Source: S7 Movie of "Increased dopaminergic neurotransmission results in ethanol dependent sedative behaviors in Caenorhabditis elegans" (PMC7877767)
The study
The authors use the nematode Caenorhabditis elegans to test how dopamine signalling, including the dopamine autoreceptor DOP-2, affects movement during long exposure to ethanol. They score the number and the amplitude of body bends separately in the anterior and posterior halves of the animal.

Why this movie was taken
It belongs to an experiment in which wild-type (N2) adults are placed on plates without food that carry exogenous dopamine, ethanol (400 mM), or both. This movie is the dopamine-only condition (40 mM final concentration, no ethanol), filmed at the 120 min time point. It is a plain greyscale view of one worm on an agar plate; there is no fluorescent marker. The methods give 1 min recordings at 10 frames per second; the playback rate of this file is not stated, and many of its frames are repeats. There is no clock or scale bar. Marks on the plate change position between the first and last frames, so the field of view was moved during filming.

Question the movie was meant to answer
How does a wild-type worm move, and how do the front and rear halves of its body bend, after 120 min on dopamine without ethanol?

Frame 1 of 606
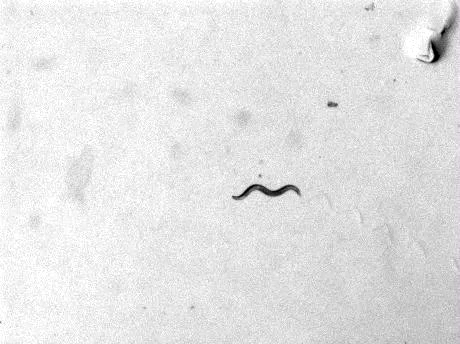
The animal is a wild-type adult *C. elegans*, which crawls by passing dorsal-ventral bends along its body. Cholinergic motor neurons contract body-wall muscle on one side while GABAergic neurons relax the opposite side. In forward crawling, B-type motor neurons sense the bend ahead and help carry it tailward. Hermaphrodites have eight dopaminergic neurons (four CEP, two ADE, two PDE), which sense mechanical cues such as food texture. Their dopamine acts on motor neurons and interneurons, where, in other work, DOP-3 slows locomotion and DOP-1 opposes it, while DOP-2 on the dopamine neurons themselves is thought to limit release. Exogenous dopamine reaches these receptors without food, and in other work it causes DOP-3-dependent paralysis (PMC5638609). This condition asks what 120 min of dopamine alone does to front and rear bending.

The worm is not limp or coiled: it holds four alternating bends, nearly two wave cycles, spread over both halves and with no flattening of the rear. Its blunter end is probably the head, because wavy grooves in the agar lie beyond the tapered end, as expected if it crawled forward along that path. So it has probably been propagating waves recently, but one posture cannot show whether it is moving now, or how fast.

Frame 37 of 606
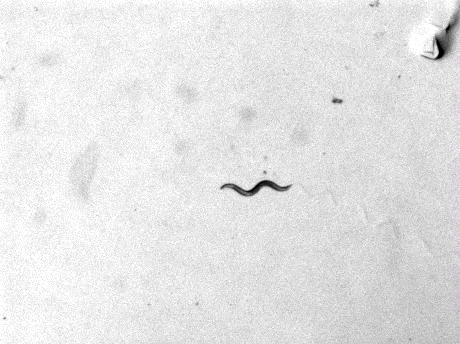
The worm is crawling forward, so 120 min on dopamine has not paralysed it. Its leading end first deepens one bend, then swings over to start the opposite one, and the existing bends pass tailward until the rearmost runs off the tail. This supports the earlier guess that the blunter, leading end is the head.

Measured against a nearby speck, which discounts the shift of the field, the animal advances by roughly a fifth of its length. The mid-body bends drift tailward by only about 5% of body length over that distance, so most of the wave becomes thrust, with modest slip. Head circuits probably start each bend, and B-type motor neurons relay it through stretch coupling.

Both halves take part, and the bend in the rear half is at least as sharply curved as the newest one at the front, so the wave is not failing midway. Slowing cannot be judged without a reliable time scale or an untreated worm.

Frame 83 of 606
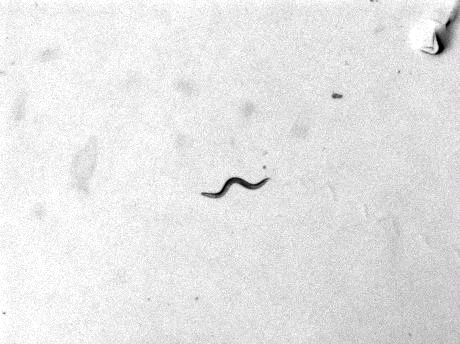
The worm keeps crawling forward through about 0.7 of an undulation cycle and starts one new bend at the head. Its head first curls deeply to one side, then swings forward toward the opposite side, probably as head motor circuits switch drive between opposing muscles. The deep head bend tilts the new stretch of path, perhaps mild steering, but there is no reversal or tight turn.

The bend formed just behind the head now lies at mid-body and is still pronounced, while the former mid-body crest has run off the tail. The next bend reaches the rear with about the curvature it had nearer the front, so the posterior transmits the wave without clear loss. The body advances about a quarter of its length while the bends drift tailward by somewhat under a tenth, again modest slip.

The rate cannot be called slow. The pictures change only every third frame; if each is one tenth-of-a-second exposure, this stretch lasts about 1.5 s, whereas spreading the file over a full minute would make it about 4.6 s.

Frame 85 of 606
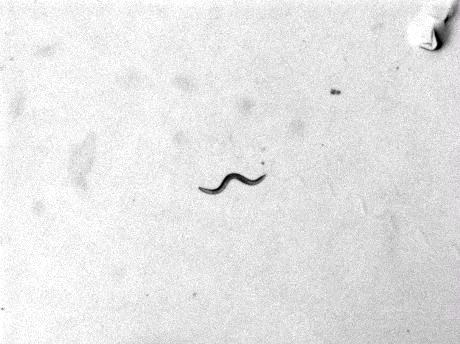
The worm is still crawling forward and is now building the newest bend at its front. The head was nearly straight at the last note and now curls further into the concave side of that bend. Head and neck muscles on that side are probably shortening while the opposing ones relax. This continues the head swing already described, and there is no reversal.

Measured against the nearby speck, the animal advances only about 1–2% of its length, and most of its apparent displacement is the shift of the field. The tail tip draws forward along the body's curve while the mid-body crest barely moves. Both halves keep their bends, with no sign of posterior failure.

This small advance appears as one step between held images, so it cannot be read as a pause-and-jerk gait or used to estimate speed under dopamine.

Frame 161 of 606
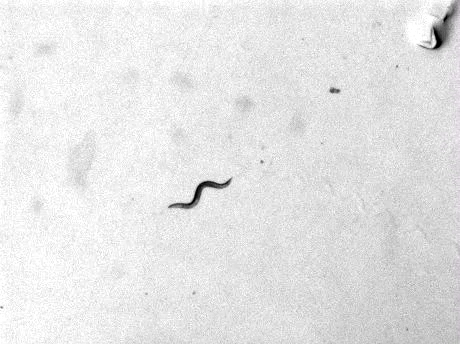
The worm completes slightly more than one undulation cycle of uninterrupted forward crawling, so two hours on dopamine has left the rhythm and its head-to-tail relay working. Its head swings deeply to one side, then back to build the opposite bend, ending in nearly the same posture as at the start. Opposing head and neck muscles probably take turns shortening as their motor drive alternates.

The old mid-body crest runs off the tail, and the bend that was behind the head is now close to the tail, where it keeps a curvature like that it had near the front. The new deep head bend becomes the mid-body crest; it drifts tailward by somewhat under a tenth of body length while the animal gains over two-fifths of its length. Most of the wave is therefore turned into progress, and the axis tilts slightly, consistent with gentle steering.

A cycle takes about 65 frames. If the held pictures are tenths of a second, that is about 2.2 s (0.46 Hz), like the 0.47 Hz of wild type crawling off food in other work (PMC7986531). Slow rhythm would follow only if the file spans a full minute, so this movie gives no sound evidence that dopamine lowers frequency.

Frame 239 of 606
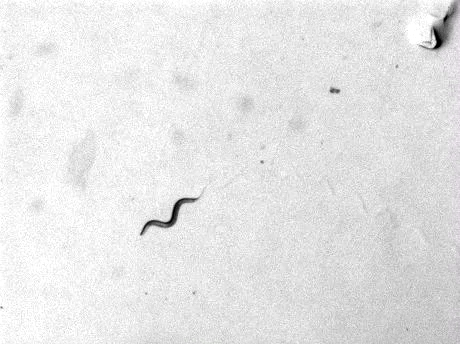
The worm goes on crawling forward through slightly more than one undulation cycle, with no reversal or pause, so its rhythm under dopamine is sustained. Its head swings to one side until it points well off the direction of travel, then crosses over to build the opposite bend and swings back again. The head bends remain deep, so head motor circuits are probably still alternating strong contraction between opposing muscles.

The first of these head bends becomes the new mid-body crest, while the bend ahead of the old mid-body crest reaches the tail tip. That bend keeps its full curvature until it nears the tail tip, so the rear transmits the wave without loss. A faint groove lies where the tail has just been, so the tail roughly followed the body's path, although the bends again drifted back by about a tenth of body length.

The field is steady here, so the advance of a little under half a body length is real. Distance and rate resemble the previous interval, giving no hint of progressive slowing. The path again tilts gently, mostly where the head swing was deepest.

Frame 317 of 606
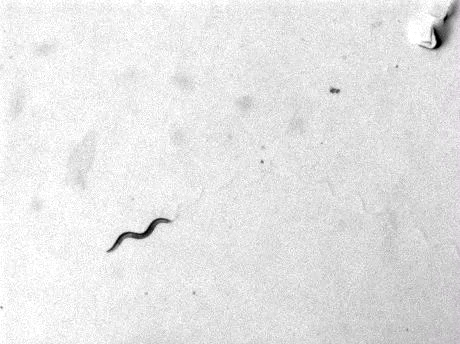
The worm makes slightly more than one further cycle of forward crawling, with no reversal or pause, so dopamine leaves its rhythm intact here too. Its head extends, swings to the other side and then crosses back, as opposing head muscles probably alternate. The bend from that swing becomes the new mid-body bend, while the old mid-body bend passes down the body and off the tail, drifting back on the agar by somewhat under a tenth of body length.

The new bends are shallower than the last set. The steep stretch of body from the earlier, deeper head swing passes into the rear and remains pronounced there, so midway through the interval the posterior bends at least as deeply as the front. Bend depth may therefore be set largely at the head and relayed backward, not fixed by position along the body. Ordinary steering could explain the variation as well as dopamine could.

The animal again gains a little over two-fifths of its length, so the smaller bends have not obviously cost it speed.

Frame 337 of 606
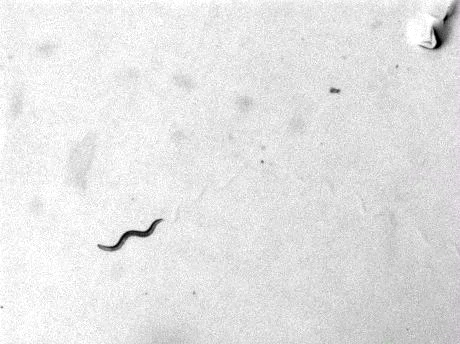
The worm keeps crawling forward and passes through about a third of an undulation cycle, with the head starting the next bend. Its head was pointing almost straight along the path; it now curls to the opposite side, so head and neck muscles on the new concave side are probably shortening while those opposite relax. Most of this swing comes early, and the curl then passes back into the neck as the body moves on.

The rearmost bend is running off the tail, which leaves a wavy groove continuing the body's curve. The bends ahead of it do not stay put: they drift tailward by about 5% of body length while the animal gains only about a tenth, so a larger share of the wave is being lost as slip than before.

The shallow bends made in the last cycle now occupy mid-body, between a sharply curved tail and the fresh head curl, which fits bend depth being set near the head and relayed backward. Shallower bends may also push less well against the agar, though one short stretch cannot show that.

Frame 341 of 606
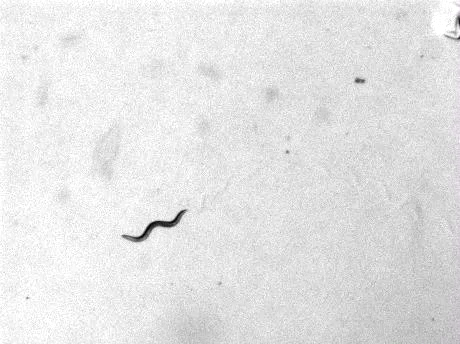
The worm is still crawling forward, but over this short interval it gains only about 1–2% of its length. Measured against the specks on the agar, nearly all its apparent displacement is the field being moved. The nose eases by about 10° out of its curl while the neck keeps its bend, with no crossing to the other side and no reversal, so muscles at the very front are probably beginning to relax.

The clearest change is at the rear: the small hook at the tail tip straightens as the last bend runs off the end. The mid-body bends stay almost fixed on the agar over this brief step, and the tail remains in line with the groove behind it. The wave is therefore still being relayed to the very end of the body under dopamine.

The change comes between held images, so this small advance is no evidence of slowing or pausing.

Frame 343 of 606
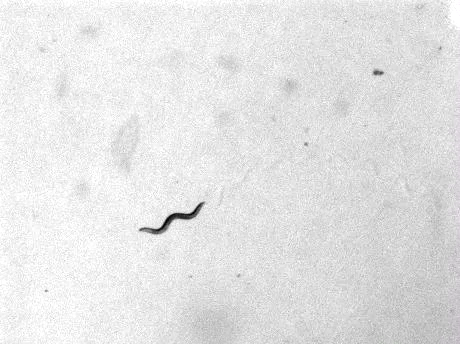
The worm is probably starting its next head bend. The nose tip, which was easing out of its curl, has crossed over and now makes a small hook toward the opposite side. The bend behind it and the rest of the body keep their shape. Muscles at the very front are probably switching sides before those of the neck, as expected if the wave begins at the head and is relayed tailward. The hook could also be a brief foraging movement of the nose, which is known in crawling worms; it counts as a body bend only if it spreads backward.

Relative to the specks, the animal gains only about 1–2% of its length, the rest of its displacement being field movement. The mid-body and rear bends stay almost fixed on the agar, so fine head control persists under dopamine while the posterior still holds its curvature.

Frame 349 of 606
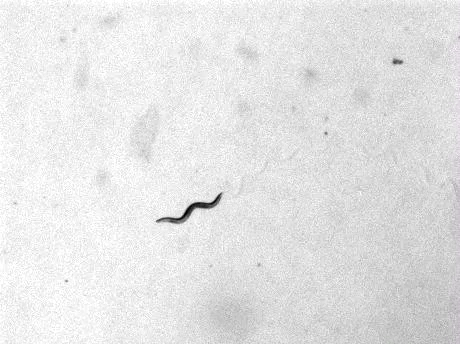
The worm is now committed to its next head bend. The small hook noted at the nose has strengthened and broadened, and its rear edge has spread from about 15% to 20% of the way along the body, although its sharpest point is still close behind the nose. This favours the start of a body bend over a brief foraging flick. Head muscles on the new concave side are probably shortening in sequence from the nose backward, while the opposing ones relax, though the bend has not yet moved into mid-body.

Measured against the specks, the worm gains roughly 3% of its length, again far less than the shift of the field suggests. The mid-body crest and rear bend stay almost fixed on the agar as the body slides through them. The tail tip loses a slight remaining hook and now points back along the path, so the last bend had not fully run off at the earlier note. Front and rear remain coordinated under dopamine, with no reversal.

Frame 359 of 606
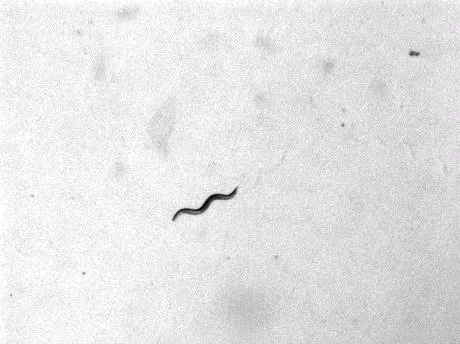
The worm completes the head swing it had begun, and the new bend is now a full curve through the head and neck. The nose sweeps sideways by roughly a tenth of a body length and points steeply across the path. The sharpest part of the curve lies clearly behind the nose, as expected if contraction on the concave side is spreading from head muscles into those of the neck. This further supports a propagating body bend over a foraging flick.

Measured against the specks, the animal gains only about 4% of its length. The next bends back stay almost fixed on the agar, and the rearmost one now lies nearer the tail tip as the body slides through it. The front is therefore building a new bend while the rear is still passing on an older one, so dopamine has not uncoupled the two halves. The head turns through about 40° over three successive held images, fastest at first, so this is a graded swing and not a single jerk.

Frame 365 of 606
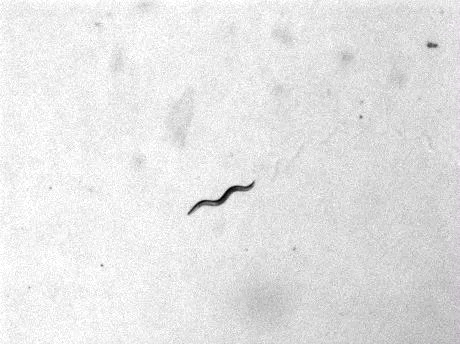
The worm slightly unbends the very front. The nose, which pointed steeply across the path, turns about 10° more forward and the head is straighter, while the crest behind it persists. Muscles on the concave side of the head are probably less contracted, with those behind them still holding the bend. This could be the start of handing the bend from head to neck, or only a brief pause or wobble within the same swing; the change is small and the opposite bend has not formed.

Measured against the specks, that crest stays almost fixed on the agar while the nose extends past it, leaving a longer stretch of head ahead of the bend. The animal gains roughly 3% of its length, and the tail slides down along its own curve into the rearmost bend, which keeps its shape. Under dopamine, the rear therefore still holds an older bend while the front adjusts a new one, with no reversal.

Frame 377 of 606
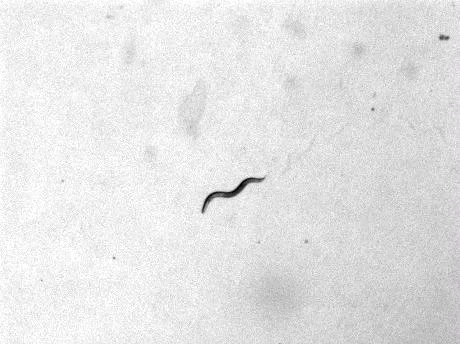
The worm deepens the same head bend and does not start the opposite one, so the slight straightening of its head was only a brief pause or wobble. The nose first hooks back toward the concave side. The curl then spreads and the hook evens out, leaving the whole head pointing steeply across the path. Head muscles on that side are probably contracting again from the nose backward. A foraging movement superimposed on the slower body bend could also explain the two-step swing.

Measured against the specks, the crest behind the head barely shifts and the nose ends about 7% of a body length farther to the side. The animal advances only about 5–6%, its upturned tail tip flattening as the last bend runs off. The bends in mid-body and just behind it are shallow at this point, but still alternate. The front therefore makes a deep bend under dopamine while the rear still relays older ones, and there is no reversal.

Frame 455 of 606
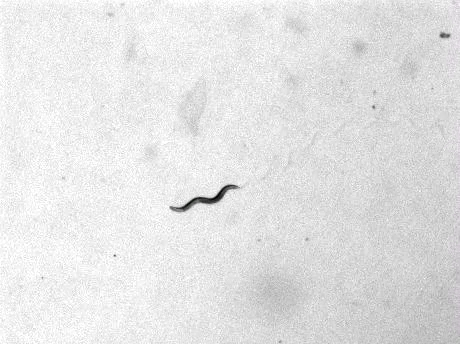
The worm completes slightly more than one undulation cycle of forward crawling, with no reversal or sustained pause. Its nose first hooks away from the deep head bend, then the whole head and neck curl to that opposite side. The head next extends, swings back less deeply, and finally hooks again, closing the cycle. Head circuits are probably still switching drive between opposing muscles, so the rhythm persists under dopamine.

The strong return swing offsets the deep bend, and the path ends tilted about 10° toward the return side.

Both deep bends slip tailward on the agar by more than a tenth of body length as they pass along the body, clearly more than bends did in the first cycles. The animal gains only about 35% of its length, roughly a fifth to a quarter less than in earlier stretches of this length, although the rhythm is no slower. Extra slip can account for much of that loss. The steep stretch laid down by the two deep swings now lies in the rear half and is more pronounced than the mid-body bend ahead of it. This again supports bend depth being relayed from the front, with no posterior failure.

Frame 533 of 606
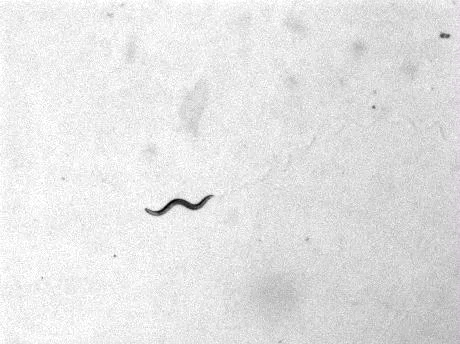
The worm completes slightly more than one undulation cycle of forward crawling, with no reversal, so head-to-tail relay persists under dopamine. Its nose hook spreads into a full head bend; the head then extends, curls steeply to the opposite side, straightens along the path and begins hooking back. Opposing head and neck muscles are probably still alternating.

The first of these bends travels into the rear half and remains about as deep as the front bends, again arguing against posterior failure. The old steep rear stretch has run off the tail.

The bends keep slipping: the crest behind the head and the bend after it drift tailward by more than a tenth of body length against steady specks, much as in the previous cycle. The animal gains only about a third of its length, with the tail drawing forward least around mid-cycle. Weaker grip or shallower bends could explain this as well as dopamine, and it does not show progressive slowing of the rhythm.

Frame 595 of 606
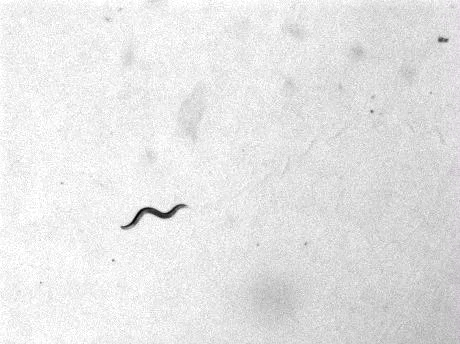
The worm crawls forward through just under one undulation cycle with no reversal, so it is still generating and relaying bends near the end of this recording on dopamine. Its nearly straight head extends to one side, then curls to the other until it points steeply across the path. The nose then turns outward to begin the next bend. Opposing head muscles probably trade drive as before.

The old head bend moves into the rear half and keeps the curvature it had near the front, though the new front bend is deeper. The former mid-body crest sharpens as it reaches the tail, so the rear still receives the wave in full.

Against steady specks, the relayed bends again drift tailward by about a tenth of body length or slightly more, so the slip continues. The animal gains roughly 30% of its length, less per cycle than in the first cycles, but its pace is slightly above the last interval. Progressive slowing under dopamine is therefore not supported.

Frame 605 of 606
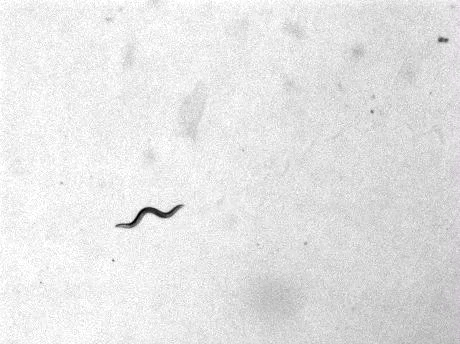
The worm ends the recording still crawling forward, extending its head into the next bend. The nose turn seen at the last note has become a longer, nearly straight stretch of head, leaving the previous bend's trough at its base. Muscles at the very front have probably relaxed out of the old curl while those just behind hold it, so the bend is being handed from head to neck.

Against steady specks, the animal gains roughly 5–6% of its length, while the bends behind the head drift tailward by about 2–3%. That is the same rate of slip as in the last cycles, only over a shorter interval. The tail tip loses its slight hook as the old bend runs off, so the rear is still receiving the wave.

Across the movie, 120 min on dopamine leaves rhythm, head-to-tail relay and posterior bending intact; whether it lowers frequency or bend depth needs an untreated worm.

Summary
A crawling worm starts alternating bends at the head, and motor neurons relay them tailward as opposing body-wall muscles take turns contracting. Dopamine receptors on motor neurons and interneurons adjust this. Exogenous dopamine reaches them without food.

After 120 min on dopamine, this adult crawled forward throughout, without a reversal. It made about nine undulation cycles of roughly 65 frames each, with no clear trend, and moved a little over three body lengths. Each picture is held for three frames. If the pictures are 0.1 s apart, as the stated filming rate suggests, a cycle lasts about 2.2 s (0.46 Hz) and the file about 20 s; if the file spans a full minute, a cycle is about 6.5 s. The first rate matches wild type off food (0.47 Hz, PMC7986531).

Bends always slipped backward a little on the agar. Until about frame 317, each lost about a tenth of body length while passing from front to rear, about a quarter of its travel relative to the body. From frames 317–345 on, this rose to about 0.15 body length, over a third. Bends also became shallower, most clearly at frames 343–377, when the head made a hesitant, two-step swing. Pace fell by about 18% (before frame 343 versus after 377), mostly through shorter gain per cycle (about 0.37 to 0.30 body length), not slower rhythm.

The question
The worm moves by sustained forward crawling, and both halves bend. Averaged over 18 bends, rear curvature was about 90% of front curvature, and bends stayed sharp almost to the tail tip (frames 161–239, 533–595), so dopamine alone caused no posterior deficit here. Two companion movies in the same held-picture format give scale. A wild-type worm on ethanol, captioned as normal, has nearly the same cycle (about 64 frames) and pace. A wild-type worm on dopamine plus ethanol, captioned as impaired, bends its head but loses most of each bend before mid-body, keeps a nearly straight rear and advances about a fifth as far. So the combination, not dopamine alone, goes with rear failure in these examples.

The movie cannot show a smaller effect of dopamine on bend number or amplitude: these are single animals, and none is an untreated intact worm.

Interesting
1. Rear bend depth follows the depth each bend had nearer the head (correlation about 0.7 over 18 bends). This could mean that the posterior mainly relays curvature under dopamine. Moderately sure. Test: correlate each bend's depth at head and tail in many worms, with and without dopamine and in *dop-3* mutants.

2. Slip rose from about frame 317–345, as bends became shallower. Shallower waves may grip less well, or agar wetness or jolting while the field was moved may have contributed; dopamine could have altered muscle drive. Fairly sure of the slip, unsure of its cause. Test: relate slip to bend depth in treated and untreated worms on matched agar.

3. No reversal occurred. In other work, dopamine acting through DOP-1 and NLP-12 promotes turning just after food is removed, and worms shift to long forward runs within about 30 min (PMC4148232). Long food deprivation might override the added dopamine, or this short run may be chance. Sure of the observation, very unsure of its meaning. Test: count reversals over longer recordings at several times off food, with and without dopamine.

